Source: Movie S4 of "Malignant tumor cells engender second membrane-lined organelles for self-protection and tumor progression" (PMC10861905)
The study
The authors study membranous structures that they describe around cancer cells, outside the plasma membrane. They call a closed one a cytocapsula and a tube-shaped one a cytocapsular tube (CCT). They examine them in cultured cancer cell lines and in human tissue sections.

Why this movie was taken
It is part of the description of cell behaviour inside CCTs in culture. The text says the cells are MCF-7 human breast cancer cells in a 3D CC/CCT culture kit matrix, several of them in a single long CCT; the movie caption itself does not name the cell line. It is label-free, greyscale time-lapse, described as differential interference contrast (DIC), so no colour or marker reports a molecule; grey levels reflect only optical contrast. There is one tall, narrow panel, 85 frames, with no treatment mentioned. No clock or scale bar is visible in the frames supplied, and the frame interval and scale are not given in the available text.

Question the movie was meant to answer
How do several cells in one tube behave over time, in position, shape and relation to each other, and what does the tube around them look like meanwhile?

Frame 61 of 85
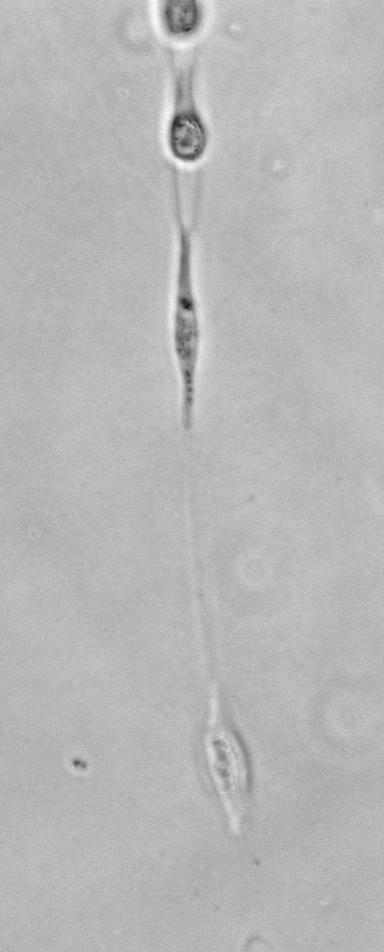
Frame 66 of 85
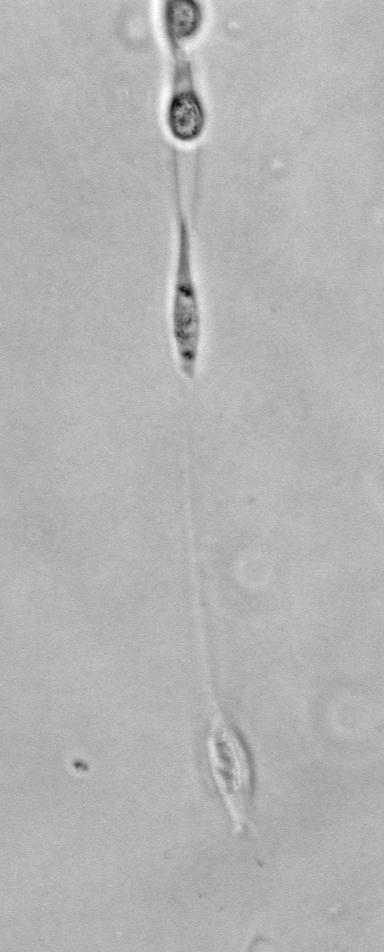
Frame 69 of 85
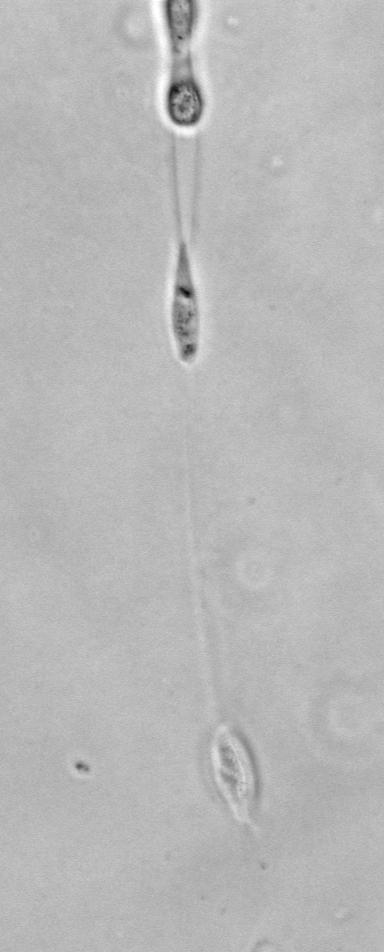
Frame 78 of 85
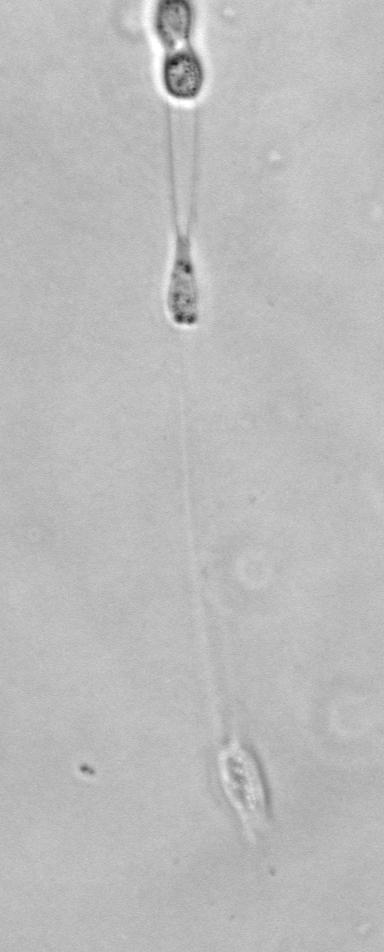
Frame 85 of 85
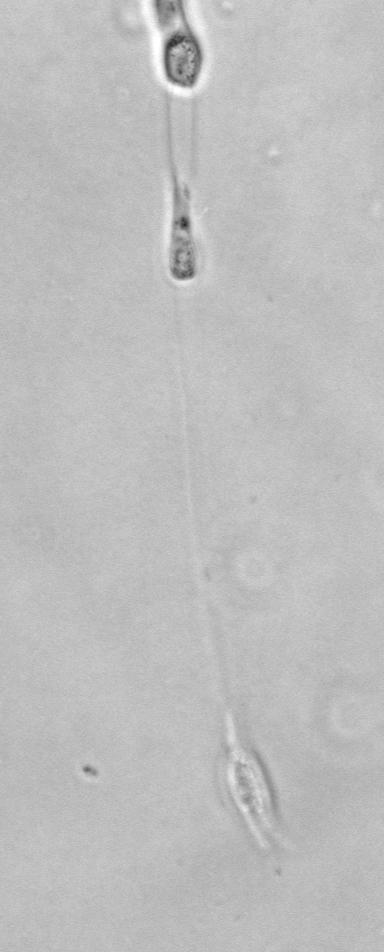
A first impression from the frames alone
The paired lines narrow at the cell front, reopen when it withdraws and narrow again when it returns. Seen: the lines meet at the third cell's tip. When the tip collapses (68-73), both lines remain and lie further apart where the tip had been, then converge again as a new front arrives (75-80). Inference: the front reversibly pulls a pliable boundary inward, so a single cell acts as a natural deformation test of the candidate wall. Lines that persist without the tip are hard to explain as prongs alone. A soft matrix groove pulled by adhesions would look the same.

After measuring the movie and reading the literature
Tube walls narrow and reopen with cell front
In one cell, seen once, two faint lines ahead of a crawling cancer cell moved apart by up to a quarter when the cell pulled back its front and came together again when the front returned, which fits a soft boundary that the cell deforms and which the authors already describe in general terms.

The tests that would settle the cause (membrane labels, gel beads, contractility inhibition, cutting a line) cannot be run on this movie, and the full cycle happens once, in one cell.

Several cancer cells crawl in file between two faint lines that the authors call the wall of a cytocapsular tube. The first reader saw the lines ahead of the third cell part when its front collapsed and close when it returned. That is confirmed. At a fixed row the gap goes from 16.7 px in frame 68 to 20.9 in frame 73 and back to 18.7 in frame 80; further ahead it goes from 19.3 to 22.6 to 19.6. Jitter is about a third of a pixel. A scan of tip positions found no other usable withdrawal: 1 of 1.

The obvious artefact is the halo around the cell. Fixed synthetic lines approached by a real cell end, or by this cell's own tapered front, show no comparable shift. Drift moves both lines together and cannot change their spacing. The lines outlast the front, and a dark nodule on one line is found again near its old place once the front withdraws, so prongs of the third cell are unlikely.

Several measurements weaken the link to the tip. Frame-to-frame changes correlate only 0.23-0.42, and the row furthest ahead is not distinct from a time-shifted null, though two nearer rows are (0 of 24 shifts). Earlier, in frames 50-58, the gap narrows from 21.8 to 17.7 px while the tip hardly moves, so something else also narrows it. Recovery lags behind the tip. I infer a soft boundary drawn in by an attached front and relaxing over minutes, at about 65%. Pulling and elasticity are untested. A membrane tube, a gel tunnel or two strands left by the cell ahead would look alike.

The other three movies were opened and none offers the same geometry. The paper already states from this movie that tube membranes adhere to cells and locally change width, showing elasticity; its stills skip the reopening and no width is plotted. Fig. S9F calls the cells Bxpc3, the text MCF-7. Elsewhere, cells attached to both walls of wide collagen tracks pull them in by 23-50%, and this needs contractility (PMC9110550). What is left as new is a timed measurement of one event, worth repeating with labelled membrane and beads.

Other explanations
1. Two strands, such as retraction fibres trailed by the second cell, gathered by the third cell's tip: explains convergence, persistence and release without a closed tube; a two-dimensional unlabelled view cannot exclude it (about 20%). 2. Slow narrowing of the gap for another reason (second cell leaving, relaxing gel), with the front adding little: fits f50-58 but cannot by itself give opening in f68-73 (about 10%). 3. Prongs of the third cell: both lines persist across the gap after the front collapses (under 5%). 4. Halo or fringe: two controls negative, though they add intensities and do not model real optics (under 5%). 5. Drift or focus: common drift cannot change spacing out and back; no focus jump apparent, though no direct focus readout exists. A gel tunnel pulled through adhesions is part of the best account and not separable from a free membrane.

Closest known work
Nearest: PMC10861905 (source, opened): same movie, states local width change and membrane elasticity; does not time or measure it. PMC9110550 (opened): HT1080 cells attached to both walls of wide laser-cut collagen tracks pull them in by 23-50% (4 example cells), partly persisting after passage; deformation lost with Y-27632. Same narrowing; differs in known collagen walls, cell line and whole-cell passage, with no front-withdrawal cycle in the passages read. PMC10431708 (opened): cancer cells adhere to membranous tubules left by fibroblasts; background for the strand rival only. PMC6946139 (abstract opening only): protrusion growth and retraction related to matrix displacement in endothelial sprouts. Left as new: the timed width measurement of one release and return.

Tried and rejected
Looking for more withdrawals: none usable. Axial dragging of the line with the tip: nodule stays within about 14 rows over the movie and 7 rows in f69-77. Narrowing by the right wall only: largely removed by drift correction. Gel displacement beside the lines: too few specks; one about 90 px away drifts smoothly, and a left ring tracker failed. S3 as control: geometry not comparable; its x=130 readings (51 to 40 px by f248) probably overlap the cell, and its rear-pocket drop at x=80 to 33-34 px in f335-340 is probably a detection jump. Nodule readings in f67-68 and f78-82 dropped because the detector jumped. Row 170 before f58 and row 185 in f54 overlap the second cell.

